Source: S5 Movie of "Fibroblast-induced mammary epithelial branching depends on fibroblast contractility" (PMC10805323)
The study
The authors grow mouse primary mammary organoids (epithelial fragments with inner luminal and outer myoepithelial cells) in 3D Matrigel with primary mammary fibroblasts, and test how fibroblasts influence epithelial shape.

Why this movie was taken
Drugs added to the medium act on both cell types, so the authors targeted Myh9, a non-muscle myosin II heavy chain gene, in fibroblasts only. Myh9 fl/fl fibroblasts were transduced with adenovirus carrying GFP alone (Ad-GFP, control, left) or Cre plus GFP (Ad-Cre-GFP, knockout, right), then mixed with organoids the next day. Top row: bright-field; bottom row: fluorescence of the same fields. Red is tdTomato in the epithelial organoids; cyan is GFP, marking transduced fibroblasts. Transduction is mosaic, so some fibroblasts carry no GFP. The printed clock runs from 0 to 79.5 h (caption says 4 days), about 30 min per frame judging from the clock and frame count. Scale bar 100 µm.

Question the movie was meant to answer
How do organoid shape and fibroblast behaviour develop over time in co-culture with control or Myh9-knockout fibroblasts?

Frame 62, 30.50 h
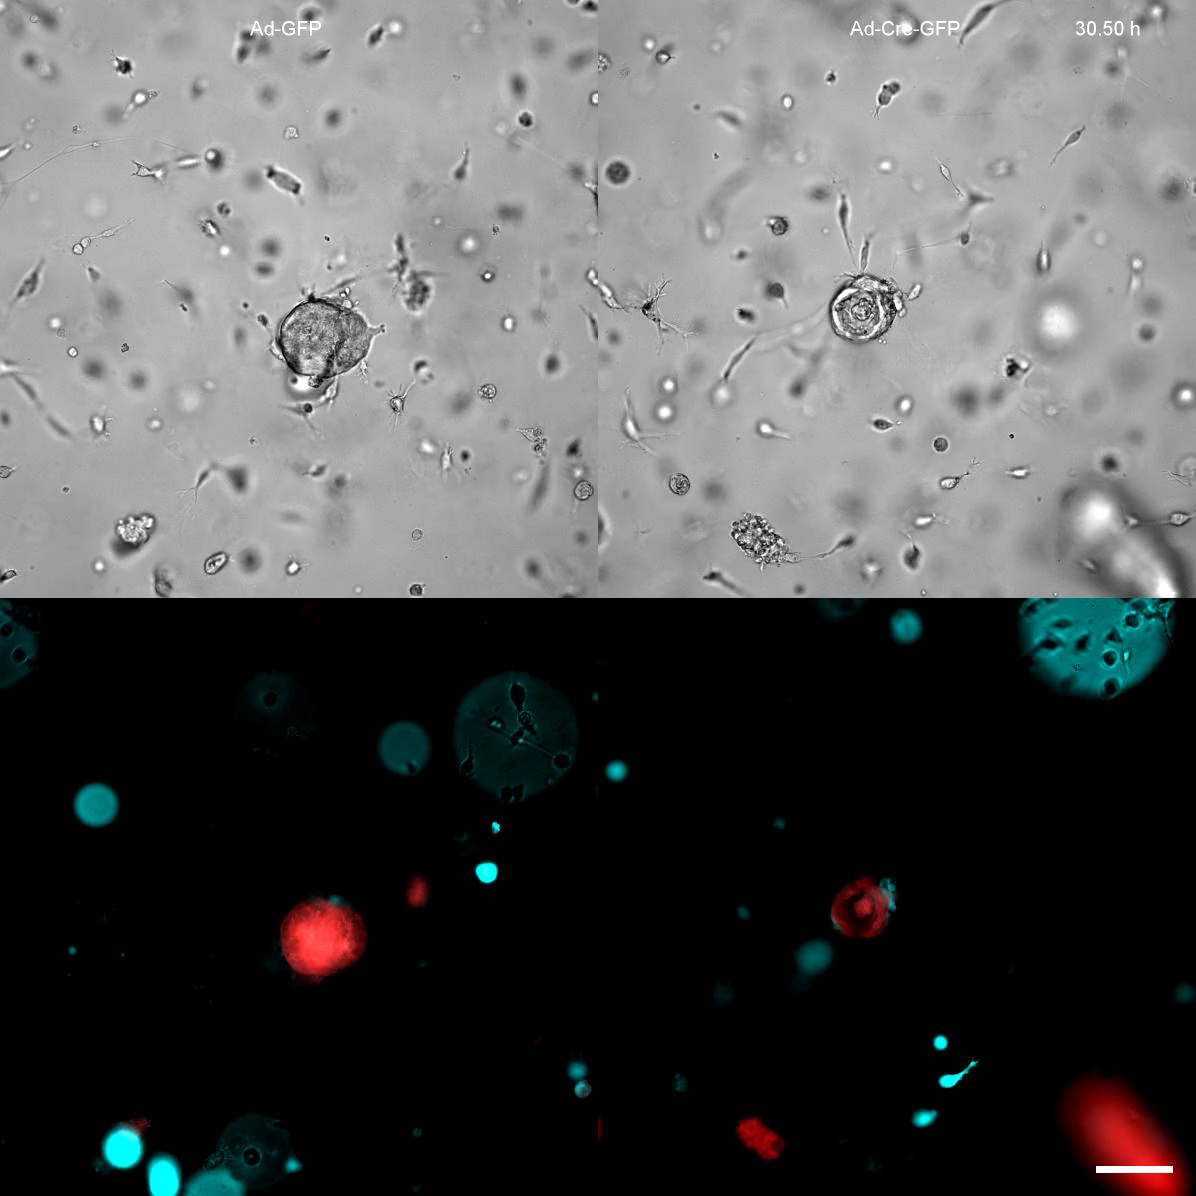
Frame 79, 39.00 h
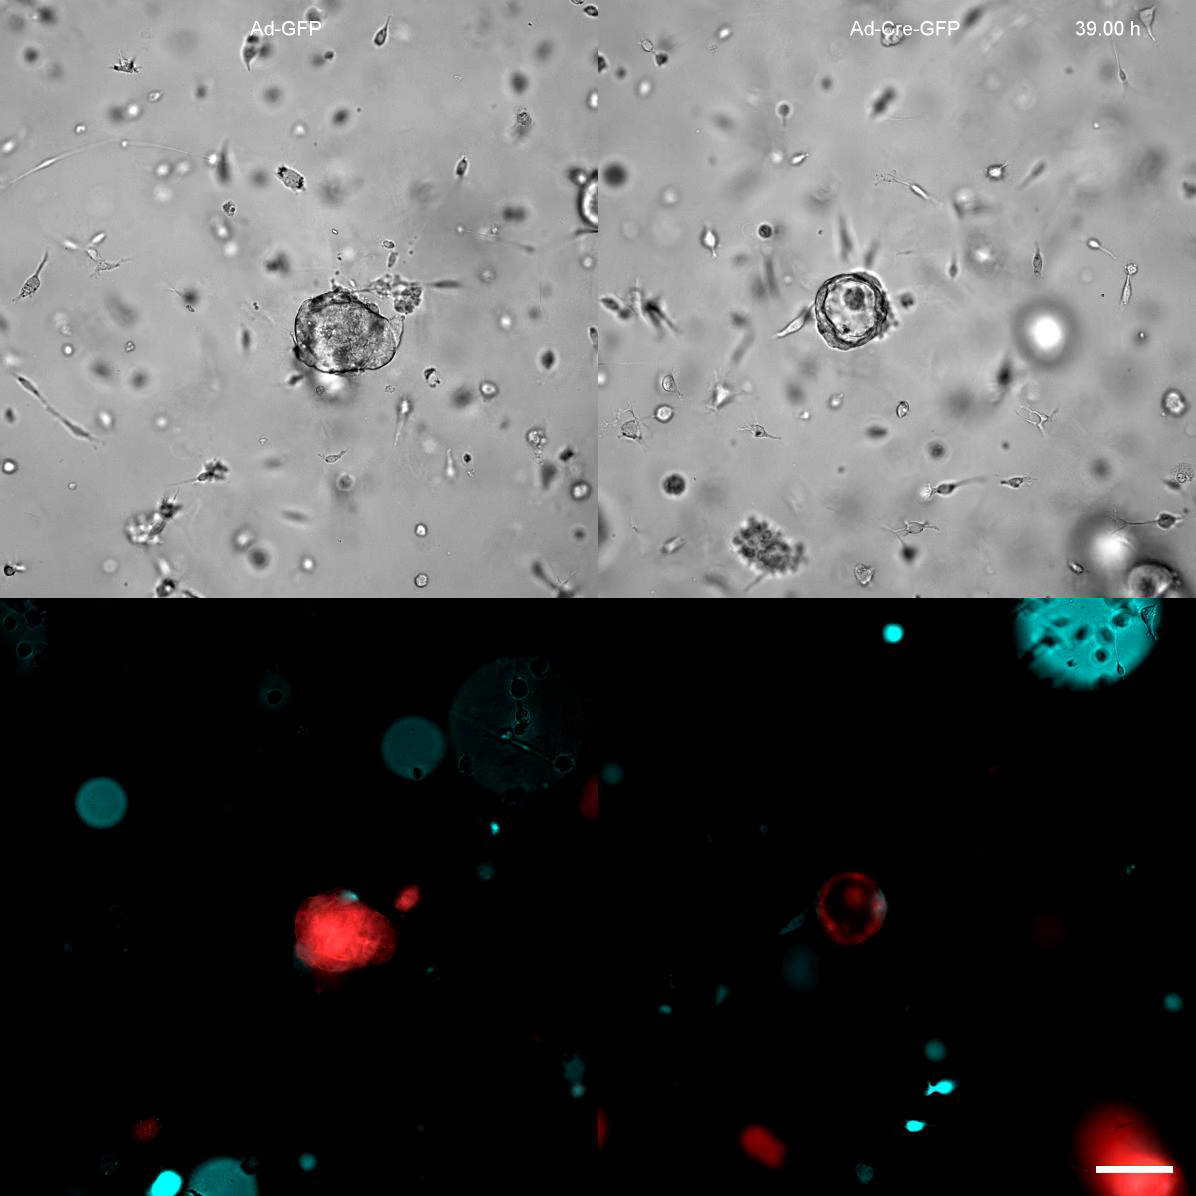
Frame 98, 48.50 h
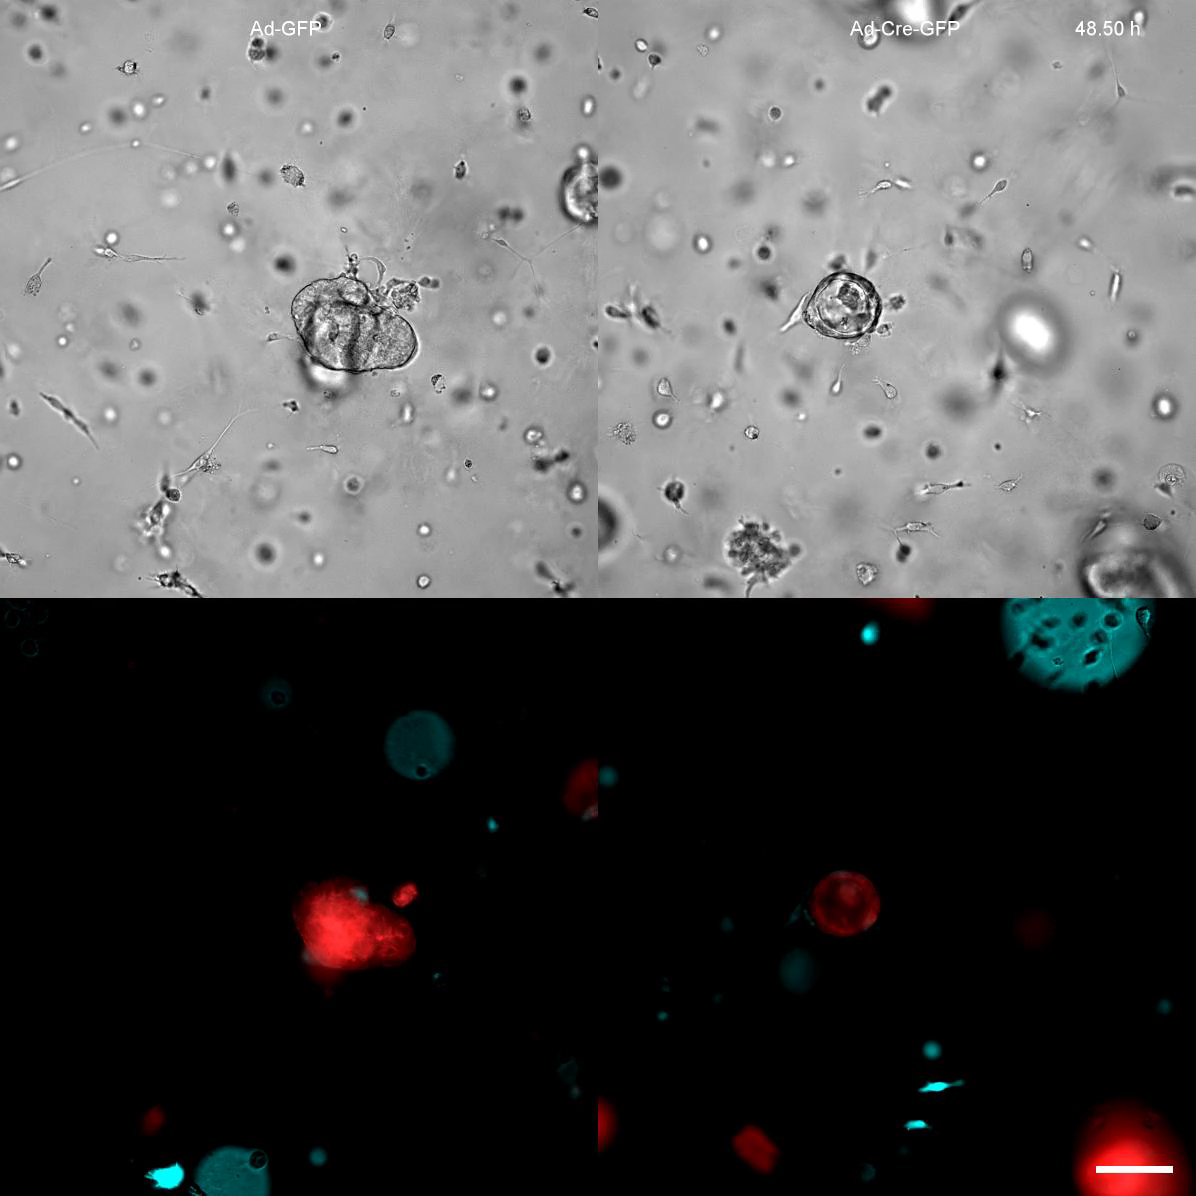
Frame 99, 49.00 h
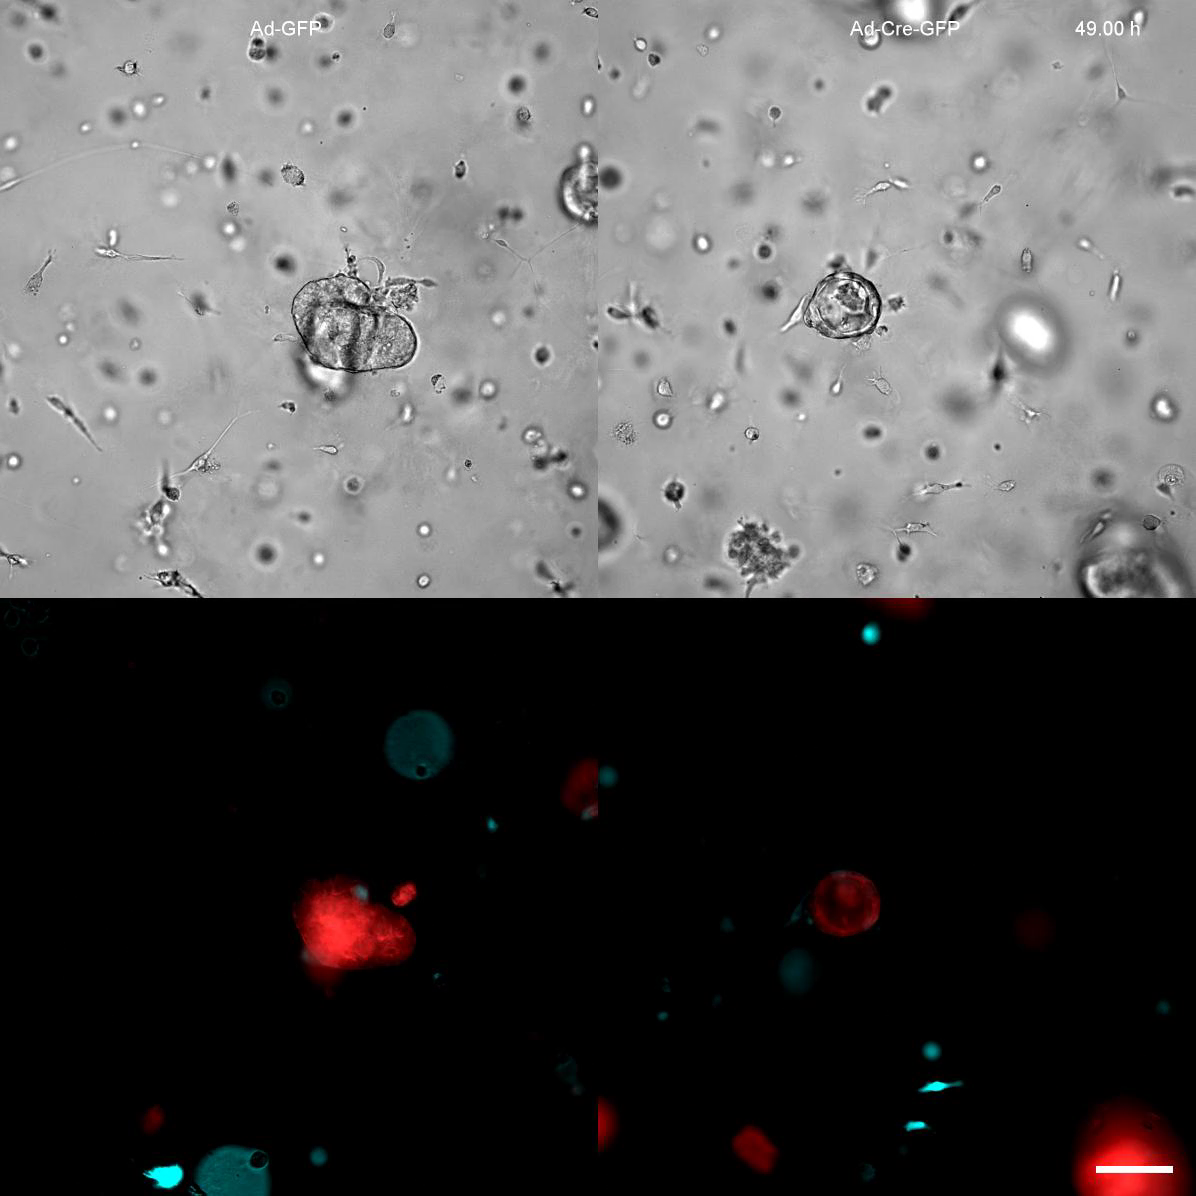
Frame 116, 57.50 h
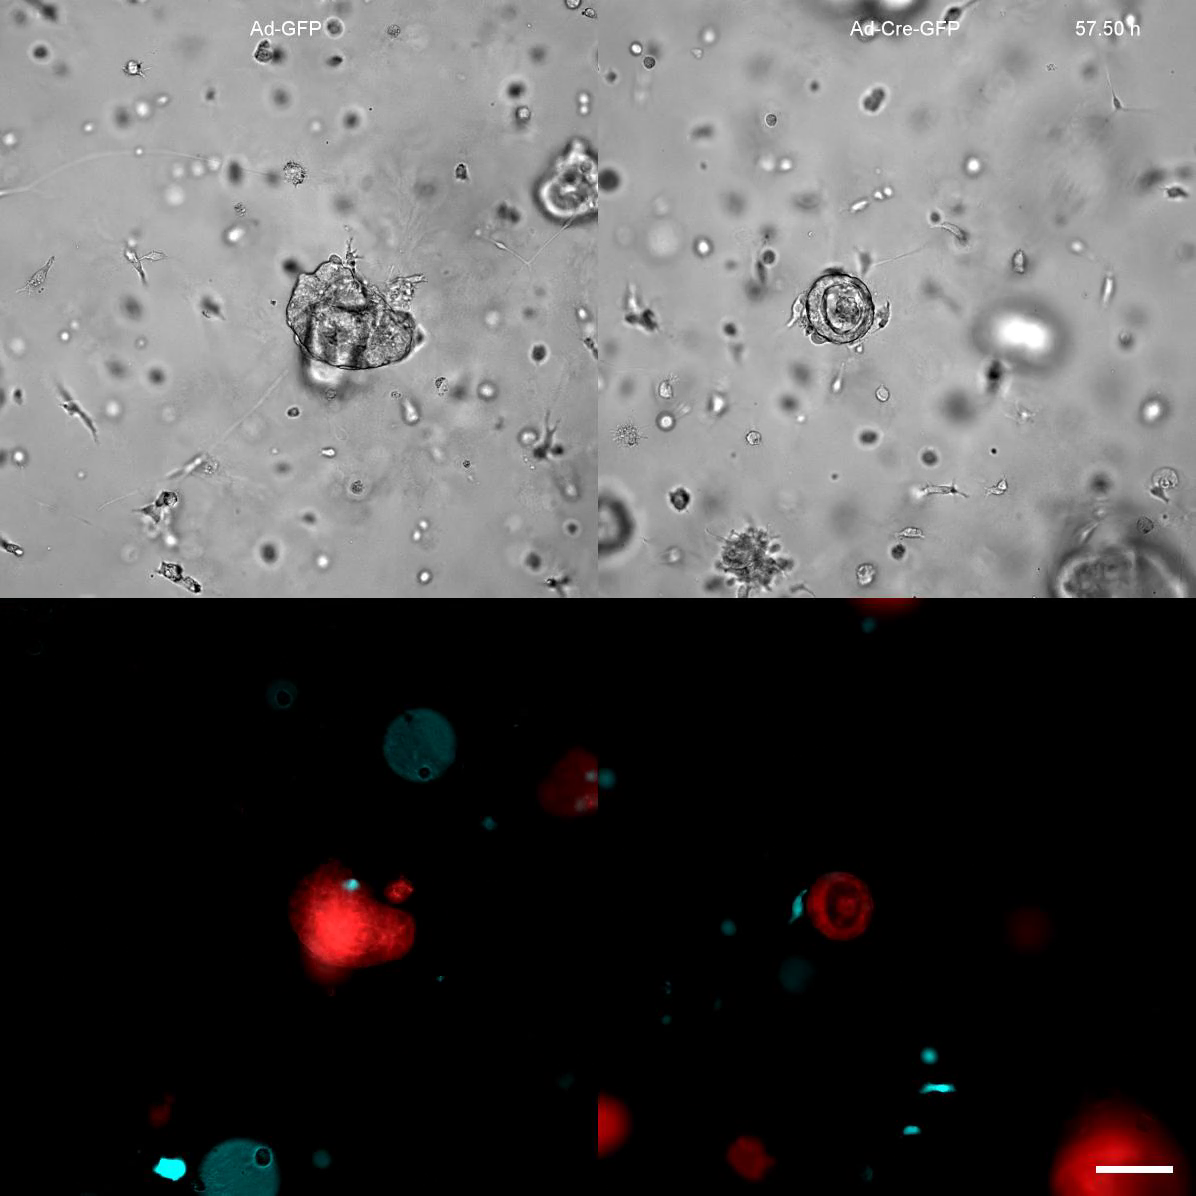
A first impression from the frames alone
The groove fibroblast precedes the notch, then switches from compact body to stretched strap as the finger becomes distinct. Seen: a GFP patch is at the crease end from about 28 h and in the notch by 48.5 h. It is compact at 57.5 h, shows an inward tail at 58 h, is compact again at 68–70 h, and is a curved strip about 60 µm long by about 71.5–72.5 h that lasts to the end. Inference: one cell may seed a cleft, wedge into it, then lie across the bud's base. The late compact-to-strap switch could mark a change from local pulling to load-bearing, or simply spreading once the groove is wide enough. Myosin activity is not measured.

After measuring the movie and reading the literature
A bud-neck fibroblast stretches after the bud forms
In the one case followed here, a labelled connective-tissue cell beside a fold in a breast-tissue organoid repeatedly reached out and rounded up, and stayed stretched across the base of a bud only after that bud had stopped lengthening and narrowing.

First, the limits: this is one cell at one bud. The test the claim needs, ablation or a tension or myosin readout, cannot be run on this movie. The tests that could be run do not favour the idea that stretching marks a tightening strap.

A GFP-positive patch sits at the organoid's upper right shoulder and can be followed from about 34.5 h. The concavity beside it grows from under 3 µm at 38.5 h to 9 µm at 50.5 h, so the cell is there a few hours earlier. It is not alone: several unlabelled fibroblasts crowd the same shoulder, so the notch cannot be credited to it. Before 34.5 h its identity is uncertain.

The inward tail at 58 h appears in the first frame after a 17 µm field shift and refocus; the paper describes daily manual refocusing. The movie does not date its onset.

The late strap is real. Another labelled cell in the same field is almost unchanged at the moment this one lengthens from 34 to 49 µm, so it is not a focus effect. But it is not one switch: three shorter extensions come and go before the lasting one at 71 h.

The bud had reached about 55 µm by 67.5 h. Its width fell from 54.5 to 37.0 µm before the lasting strap, then rose to 45 µm while the strap was present. The narrowing while the cell was mostly compact goes against a purely passive view and leaves early pulling possible, by this cell or its neighbours. The later widening goes against tightening by the strap, though not against passive holding.

In S2 the one neck cell followed reaches the neck after the bud is visible, stretches to about 50 µm, and shortens to 35 µm without bud loss. In the Ad-Cre field the one fibroblast followed is about 40-50 µm long beside a round organoid with no notch. S4 is unlabelled.

I favour ordinary motility followed by spreading on a curved surface. The cause is inferred.

The paper already reports early contact, neck loops and a role in branch maintenance, and Fig 4E shows this very strap. A reviewer raised induction versus stabilisation. Contractile tumour fibroblast rings that form a bud, and recoil on ablation, are known. What remains is the unplotted timing of one cell against its bud.

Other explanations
1. The cell pulls locally while compact, then becomes a load-bearing strap. For: narrowing from 54.5 to 37.0 µm while compact; neck fibroblasts contain actin cables and P-MLC2; inhibitors on day 3 cause branch retraction. Against: no further narrowing and a rise to 45 µm once the strap is present; reversible extensions; S2 neck cell shortens without bud loss (1 of 1). Holding a bud against widening cannot be excluded without ablation. About 15%.

2. Focus or rotation reveals a cell already spread in z. For: 58 h refocus and organoid rotation. Against: another GFP cell in the same field is unchanged at frames 142-143, processes begin at 139-142, and the strap keeps lengthening for 8 h. About 10% for the strap; it explains the sudden appearance of the 58 h tail.

3. A different cell replaces the first. Open before 34.5 h and across the field jump at 58 h; unlikely for the strap, about 5%.

4. Unlabelled fibroblasts made the notch. Compatible with all the above; several are at that shoulder from 31-35 h.

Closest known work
PMC10805323 (source, opened): nearest. Same system; reports early contact, neck loops, active myosin and branch maintenance. Left over: the timing of one cell's shape against its bud, n = 1.

PMC10618488 (opened): contractile cancer-associated fibroblasts form a ring within 8 h, deform the cluster into a bud that then stays stable; separate tumour slices and co-cultures recoil after laser ablation. Same idea of a load-bearing ring; differs in being multicellular, tumour, and on 2D gels.

PMC10112963 (opened): FGF2-driven mammary bifurcation in organoids separated from stroma; clefts form without added fibroblasts.

PMC8988230: search result only, not opened.

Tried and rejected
Came out against or uncertain for my reading: in the first width run, the row 26 px below the tip gave rho = -0.73 between cell length and bud width. That seam's left edge ran at x = 315-318, well outside the bud edge at about 330 and towards an out-of-focus dark blob. With edges constrained, rho over all frames is 0.03, -0.12, -0.42, -0.37 and -0.13 for the five rows, and from frame 132 on 0.87, 0.61, 0.06, 0.14 and 0.52. The lower rows remain partly contaminated at frames 135 and 144-151, so I rely on the 17 and 20 px rows. Frame-to-frame changes correlate weakly (0.37, 0.29, -0.16).

My first draft said the finger did not narrow at all; measured properly it narrows before the strap, and the text is corrected. My first draft also said part of the Ad-Cre cell's lengthening came from the refocus; its length before that jump depends on threshold, about 32 µm at frame 114 against 41-43 µm at frames 115-116.

Red-mask notch depth after frame 116 rejected: it jumps from 7 to 35 µm, which reflects the refocus and the mask taking in a neighbouring fragment. S2 compact values at 63-64.5 h are partly segmentation splitting body from process. The first crop cut off the notch and was redone (then 5-9).

